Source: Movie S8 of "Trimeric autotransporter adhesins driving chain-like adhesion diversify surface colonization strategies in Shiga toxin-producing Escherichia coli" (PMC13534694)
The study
The authors film bacteria attached to glass in a flow chamber fed by a syringe pump, and test how surface adhesins of the Eib family affect the way cells grow, stay attached and respond to fluid shear.

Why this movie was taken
It is the comparison for films of bacteria carrying the adhesin EibG. Here the strain is JNEC-KY208 with eibG deleted and the related adhesin EibA expressed from a plasmid (pGEM-eibA). Phase contrast, single panel, no fluorescent marker; bacteria appear dark on grey. Medium is LB at room temperature (24–26 °C); in the paper's set-up, flow comes from the right side of the chamber. The top-right label gives the flow speed near the glass: 22 µm/s at the start, 22 mm/s at the end. The top-left clock runs from 00:00:00 to 03:44:28, apparently h:min:s; the interval between frames is not stated and may not be constant. Scale bar 50 µm.

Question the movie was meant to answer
How are attached EibA-expressing bacteria arranged over time under slow flow, and what, if anything, changes when the flow is made much faster?

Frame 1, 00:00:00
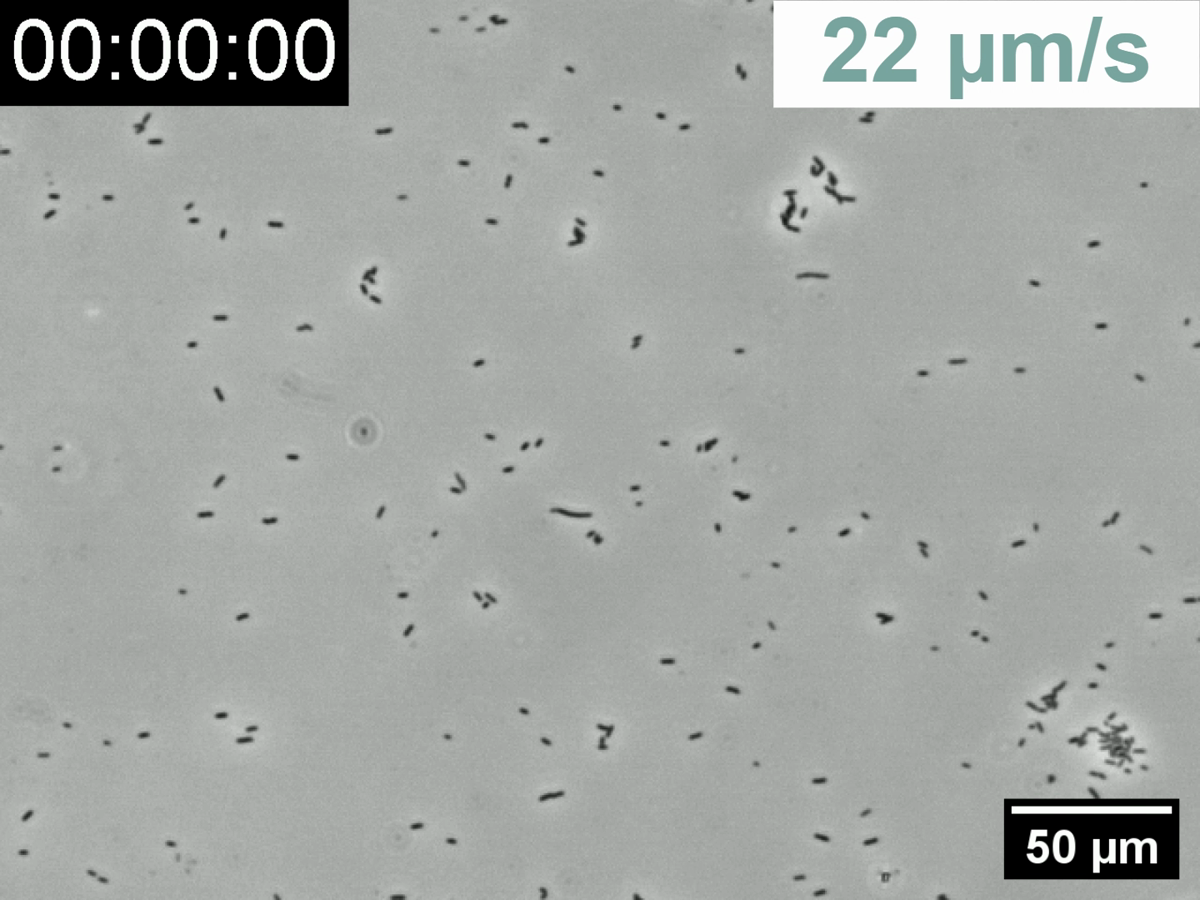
The system is a sparse population of *E. coli* lying on a glass surface and carrying a plasmid for EibA; nothing in the frames reports how much EibA reaches each cell's surface. Eib proteins are trimeric autotransporter adhesins: three identical chains form a stalk carrying a head away from the cell, anchored by a barrel in the outer membrane. Such adhesins can hold a cell to a surface or to its neighbours. In laboratory *E. coli*, EibA gave small clumps but no chains and little adhesion to plastic (PMC12511318), so other structures may do much of the holding here. Slow flow supplies LB and removes loose cells; the later thousandfold faster flow will test whether the bonds withstand shear.

At the start, most cells are singles or pairs spread across the glass and sharp in one plane, as expected of surface-attached bacteria, although one frame cannot prove they are fixed. Several pairs lie end to end or bent at a junction, probably recent or unfinished divisions. A few rods are much longer, perhaps filaments or unseparated daughters. Small irregular groups and one aggregate of a few dozen cells already exist; they could have arrived as clumps or formed by cell–cell adhesion before filming. About three-quarters of the singles lie within 30° of the flow axis, possibly aligned as they attached, but no ordered chains dominate.

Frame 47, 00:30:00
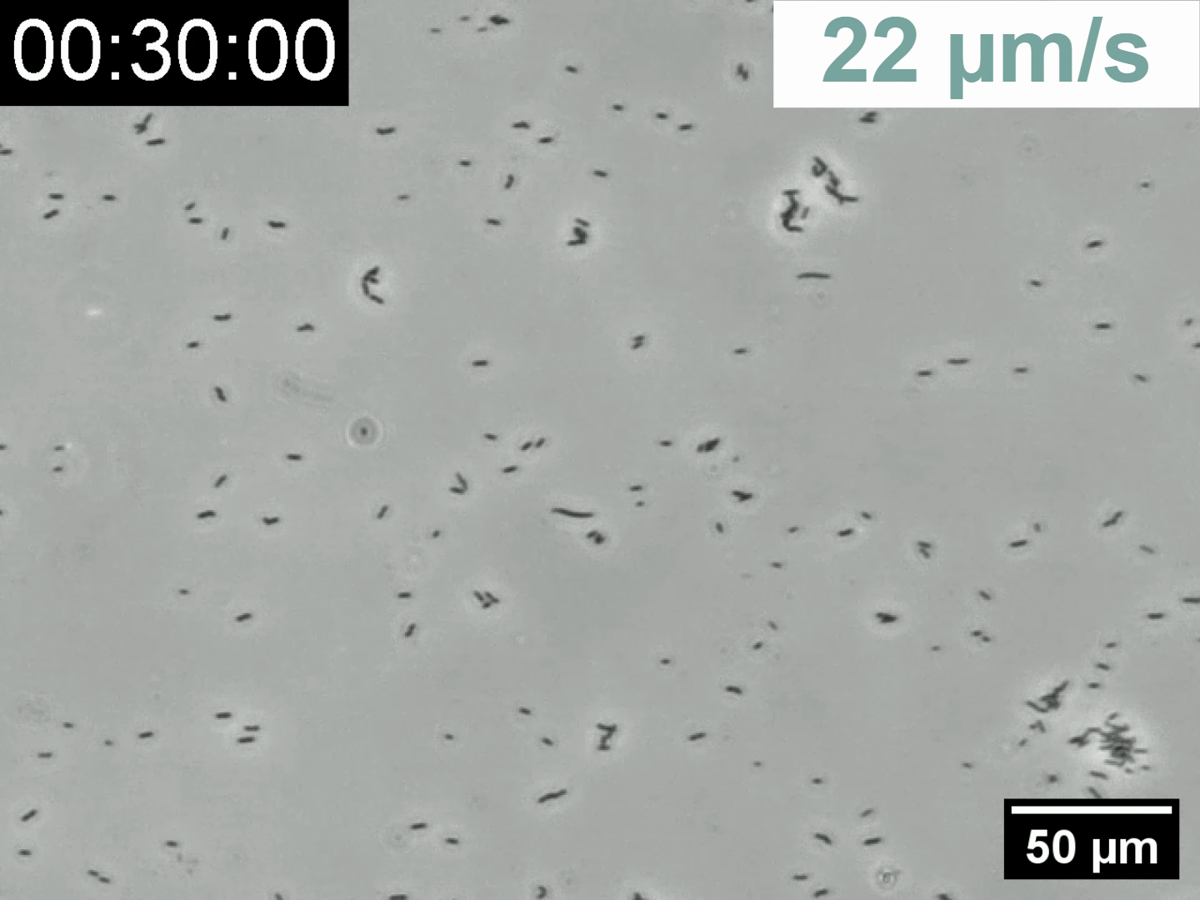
The attached bacteria are holding their places on the glass while growing slowly, with little change in overall arrangement. Nearly every cell, pair and cluster can be matched to its starting position after 30 minutes at 22 µm/s, which now supports firm attachment rather than chance settling. This fits adhesion through EibA, but without an EibA-free control, other surface structures could contribute.

Growth shows in small changes: several rods are slightly longer or now kinked at the middle, as expected when a septum forms and the daughters begin to hinge apart. In the arc-shaped group, lengthening cells have narrowed the gaps between neighbours. The modest gain is plausible for *E. coli* at 24–26 °C, perhaps still recovering from loading.

Attachment is not entirely rigid. One single rod swung closer to the flow axis, probably pivoting on a local contact. Two rods are replaced by shorter ones at the same sites, probably because one daughter left after division, though tilting could look similar. The clusters show no clear recruitment from the stream.

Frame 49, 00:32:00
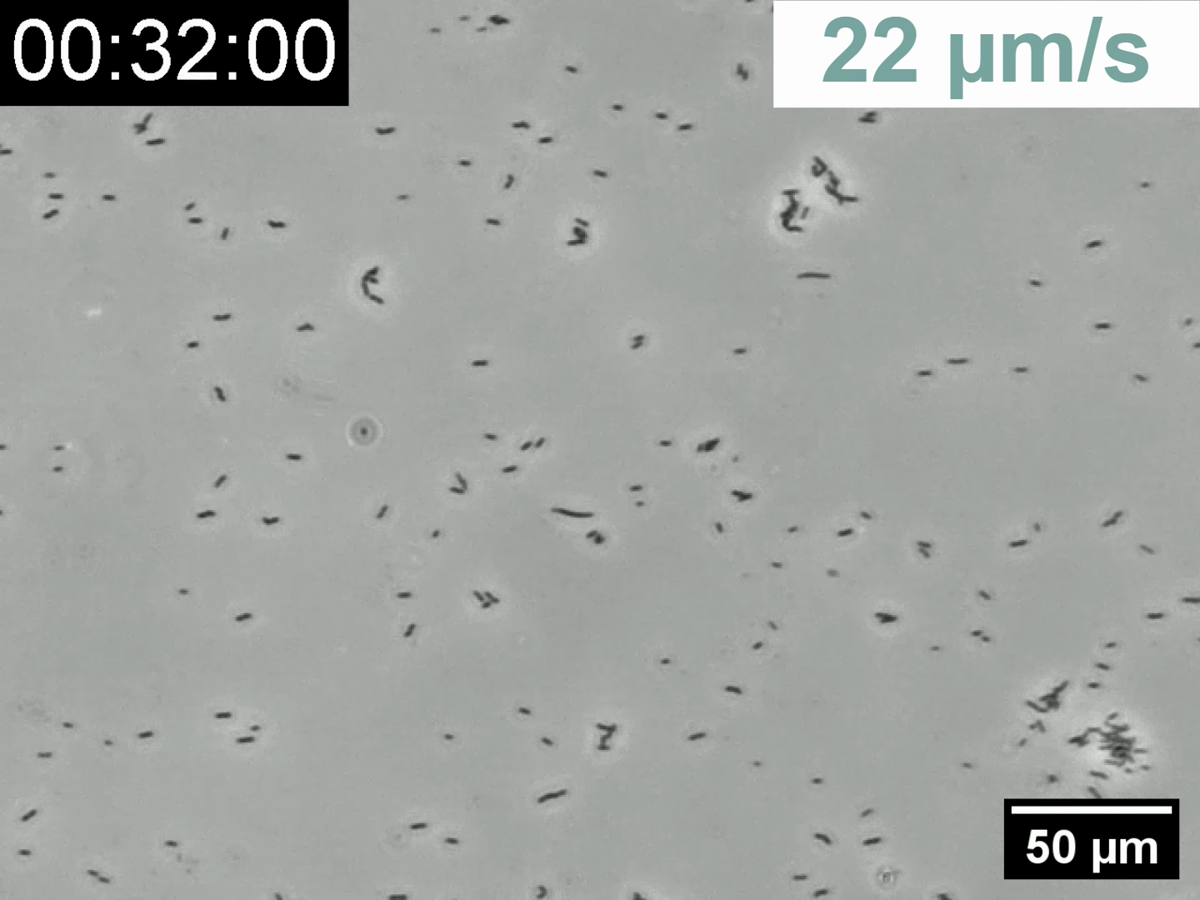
Over two minutes the population stays almost fixed, but it exchanges a few single cells with the slow stream. A new rod now lies beside two attached rods near the downstream edge of the field, roughly 6 µm from its closest neighbour, where only a faint smudge was visible before. Both neighbours keep their length, so it was not born from them by division. It probably came down from the fluid, perhaps after release elsewhere, and is now in the plane of the glass. A second, fainter and blurred rod appears in open space in the central-right part of the field, probably passing just above the surface. Whether either is firmly bound needs later frames.

Elsewhere, one rod in a close pair is abruptly about half as long and keeps its upstream part, most simply because its downstream daughter left, although a tilt could look similar. The clusters and the bent pairs are unchanged, as expected for so short a time. The new rods came to bare glass rather than onto other cells, so they show no cell–cell capture by EibA.

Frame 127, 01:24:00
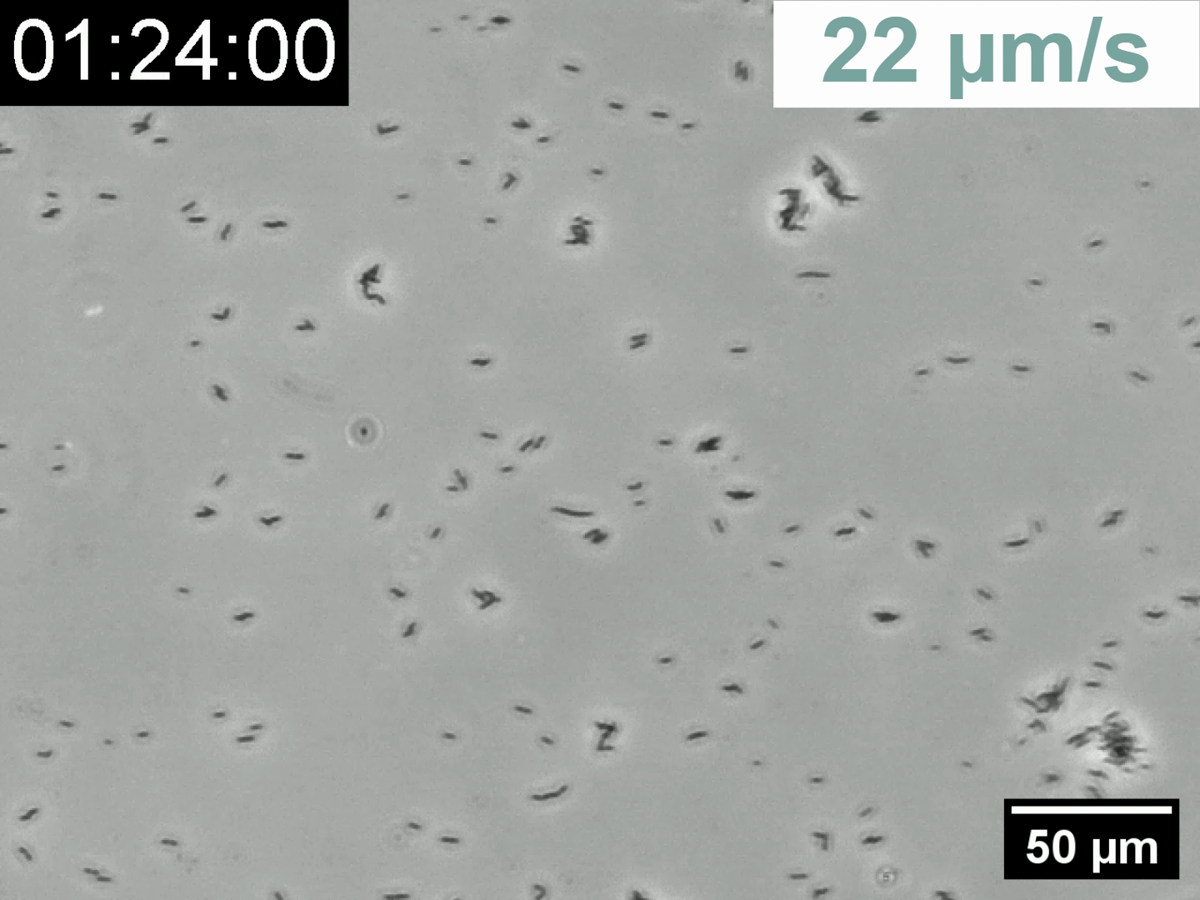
The attached bacteria are growing and dividing in place, and daughters that stay often end up side by side. Several single rods have become tight parallel or V-shaped doublets, and the small groups have filled in: the arc-shaped group is thicker at one end and the neighbouring large clusters are more compact. This happens gradually, without visible clump arrivals, so growth probably explains most of it. Lateral EibA contacts may hold the daughters together, though glass anchorage alone could also force growing cells to hinge and fold. No long end-to-end chains appear.

Other sites lose cells. More than a dozen rods or pairs abruptly lose up to about half their length, most simply because one daughter left after division. Retention is therefore incomplete, yet more is kept than lost: the area covered by attached cells rises by roughly a fifth over these 52 minutes while the number of separate cells and groups stays near 120, so the field remains sparse.

The two recent arrivals are both gone again by about 00:33, so neither bound firmly.

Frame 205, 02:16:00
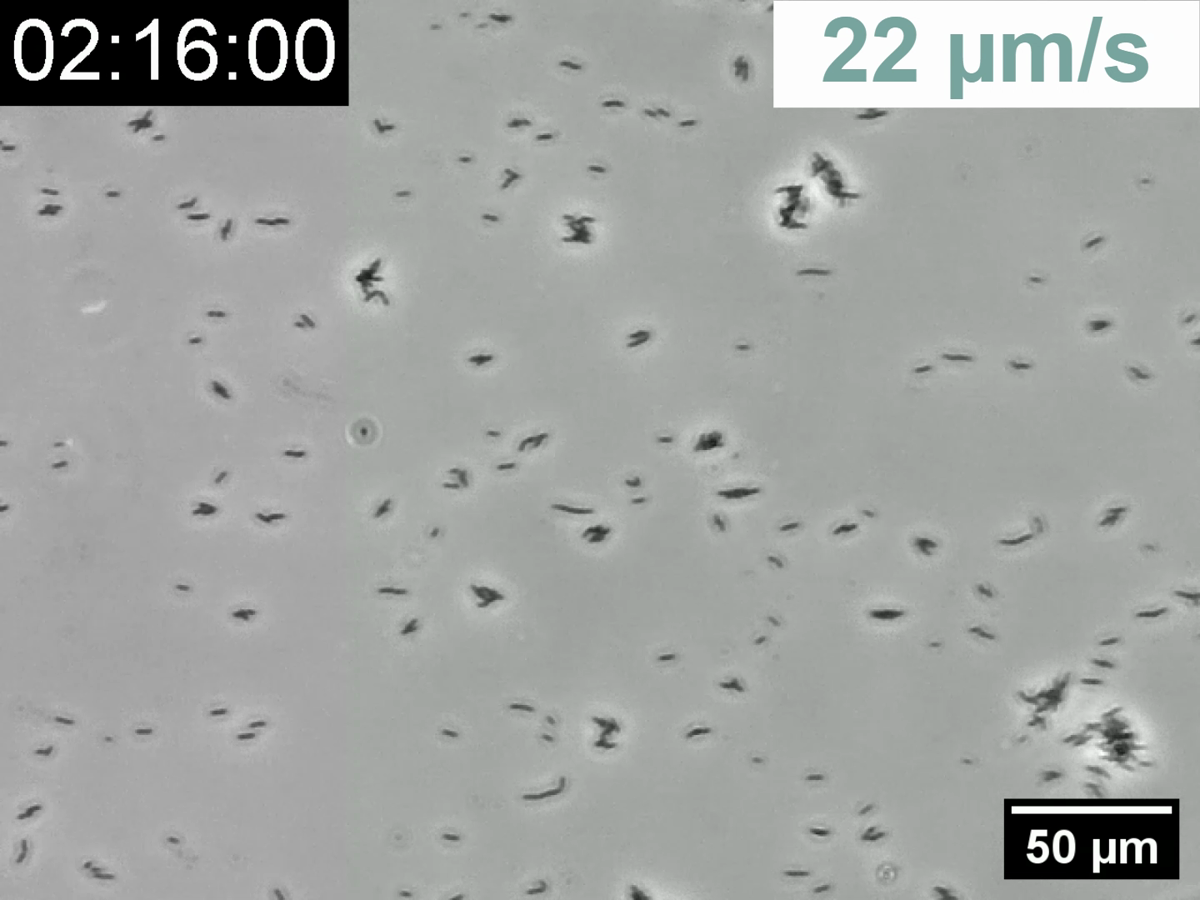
The attached bacteria keep growing and dividing on the glass, and daughters kept outnumber daughters lost: the area covered by attached cells rises by about a fifth over 52 minutes. The field still looks sparse because the gain goes into existing sites while the number of separate cells and groups stays near 120. Most small groups keep their sites: the Z-shaped cluster's gaps narrow, the compact group above mid-field opens into an X, partly in one step near 02:01, and one bent pair folds into a parallel doublet. Several rods lengthen, including a long one that now bends sharply. Slight defocus makes the groups look thicker than they are.

Loss is abrupt. One V-shaped pair at upper left holds until about 01:49 and is a single rod by 01:51, leaving its partner flat on the glass. Daughters can therefore touch for at least 25 minutes without being locked together; probably the lost cell had a weak surface bond and a weak contact with its sister. Several other rods also shorten by about half.

Many singles change little in length over 52 minutes, implying slow growth, perhaps from plasmid burden or cool conditions. Local growth still explains cluster expansion better than capture, and no long chains form.

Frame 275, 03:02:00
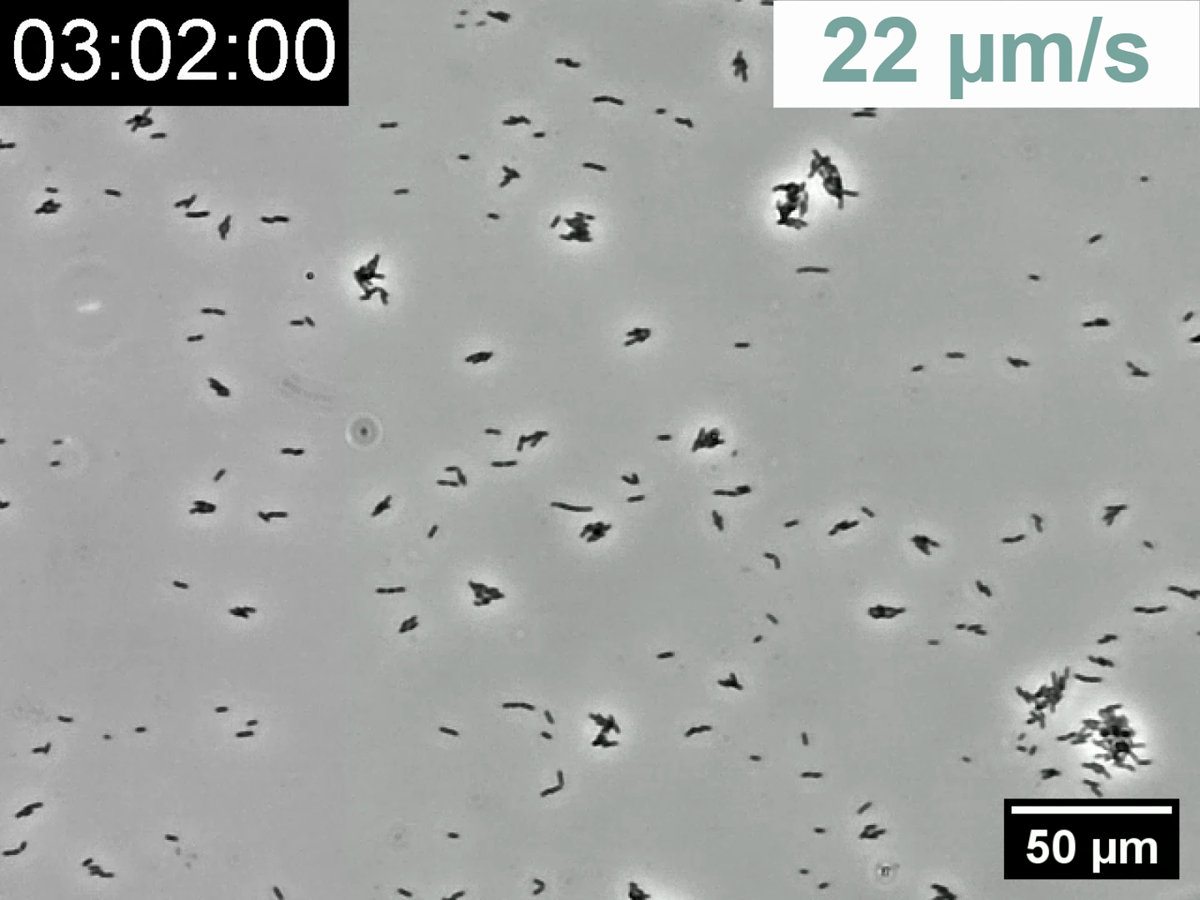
The attached population keeps gaining biomass slowly, by about a tenth in the last 37 minutes, while individual daughters keep peeling off into the slow stream. Two long bent rods, one near the large aggregates and one below mid-field, each lose about half their length between 02:24 and 02:33, and both keep the upstream part. A compact group drops a cell near 02:41, and a long rod shortens after 02:54. These sudden steps fit release of a divided daughter with too little surface or sister contact.

Some cells leave their neighbours without leaving the glass. At 02:32–02:34 the downstream arm of the X-shaped group comes off as a single cell, stops about 4 µm farther downstream and stays there, so its cell–cell contact probably failed while it kept or remade a surface bond.

Some cells also come in. A cell seen end-on settles just beyond the upper-left cluster at 02:24, and a rod lying across the flow appears near 02:29; both are still in place at 03:02, so settling sometimes gives lasting attachment. Another, seen at 02:48, is gone by 02:54. Two short rods also appear downstream of the largest aggregate, probably shed from it or resettled nearby. Clusters keep their sites as loose, branched groups.

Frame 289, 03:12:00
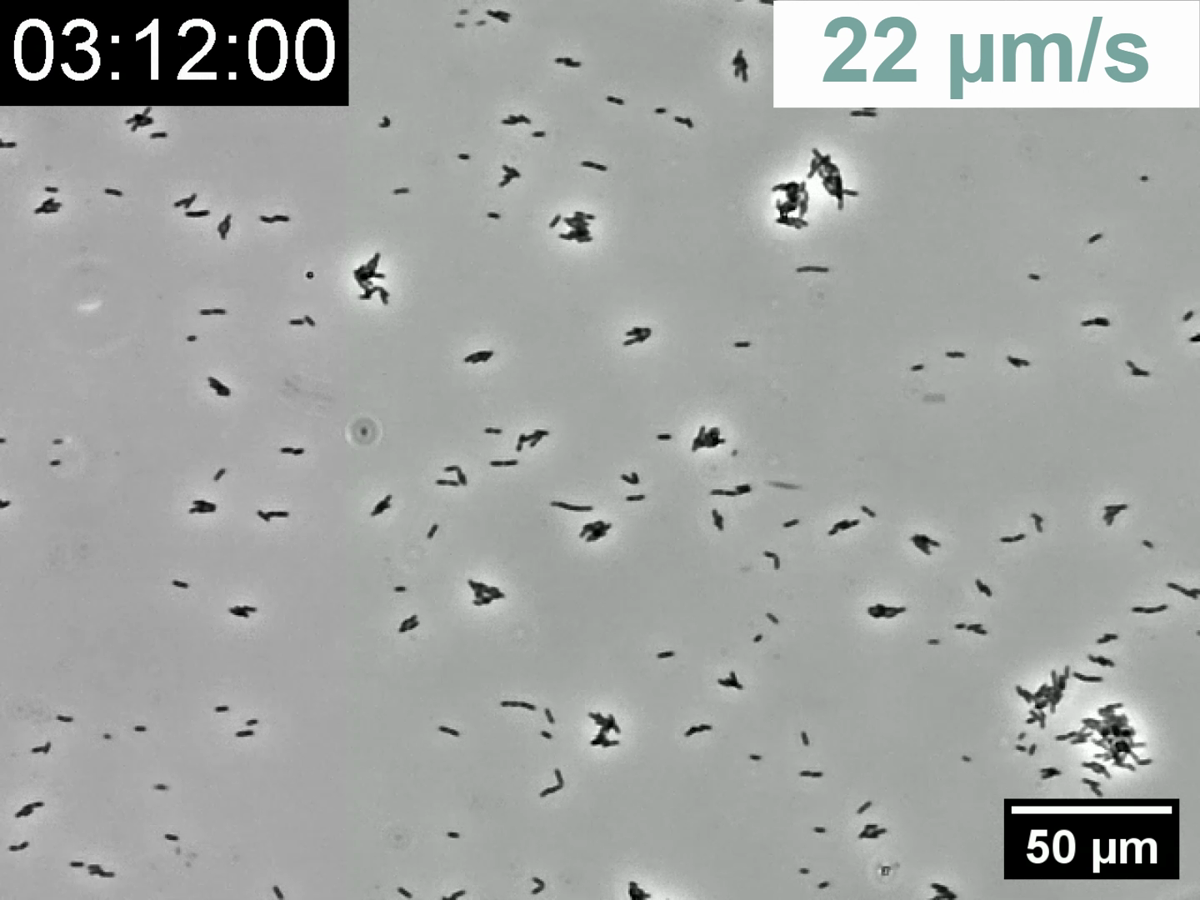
The attached population still turns over by single cells while its framework of clusters holds. Two long rods, one near the top of the field and one left of the fan-shaped group below mid-field, each lose about half their length within minutes, between roughly 03:02 and 03:09. In both, the half that stays is the upstream one, so the downstream daughter probably left after septation, when drag no longer had to break a shared envelope, only weak surface and sister contacts. Two cases cannot establish a directional rule. Another rod near the top becomes a small hooked shape, perhaps by folding at a septum or tilting.

One cell changes partner contacts without leaving the glass. In the small group at the lower left, it swings off its neighbours between 03:09 and 03:12 and comes to lie free, about 4–5 µm downstream, so a cell–cell contact failed while a surface contact apparently survived or re-formed.

Cells are still passing: two faint, blurred rods are probably drifting just above the glass. One cell appears just upstream of the compact X-shaped group at 03:06 but is gone by 03:09, so close approach did not lead to capture. A new rod also lies alone nearer the lower-left clusters, with its attachment untested. Established clusters barely change, again favouring slow local growth over recruitment.

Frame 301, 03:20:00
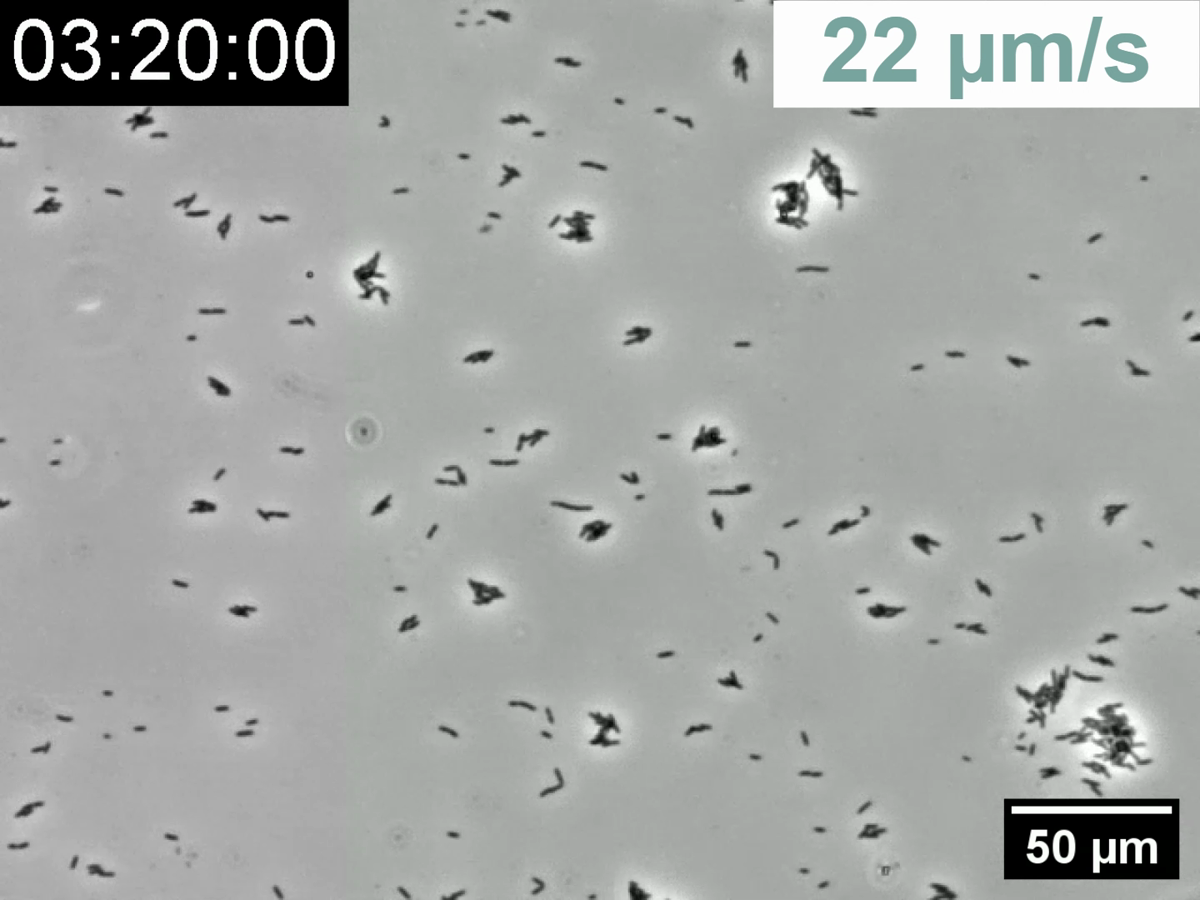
The population keeps shedding single daughters from growing rods, and this interval suggests which daughter is usually lost. Five rods shorten to roughly half their length in eight minutes: one at the top of the field, two near its centre, a bent one downstream of the X-shaped cluster, and one at the upstream edge. Four keep their upstream part and one central rod keeps its downstream part. This strengthens the earlier hint but shows it is only a tendency. A rod held mainly near one pole would probably trail downstream like a weather vane, so its free daughter would sit downstream and leave once septation ends.

Retained cells can also fold: the straight rod beside a small group right of centre became a hook within about two minutes and stayed hooked, probably bending at a division site.

The two blurred rods have gone, consistent with drifting cells. A few new rods have appeared, including one just downstream of a compact group but not touching it. The established clusters show no clear recruitment.

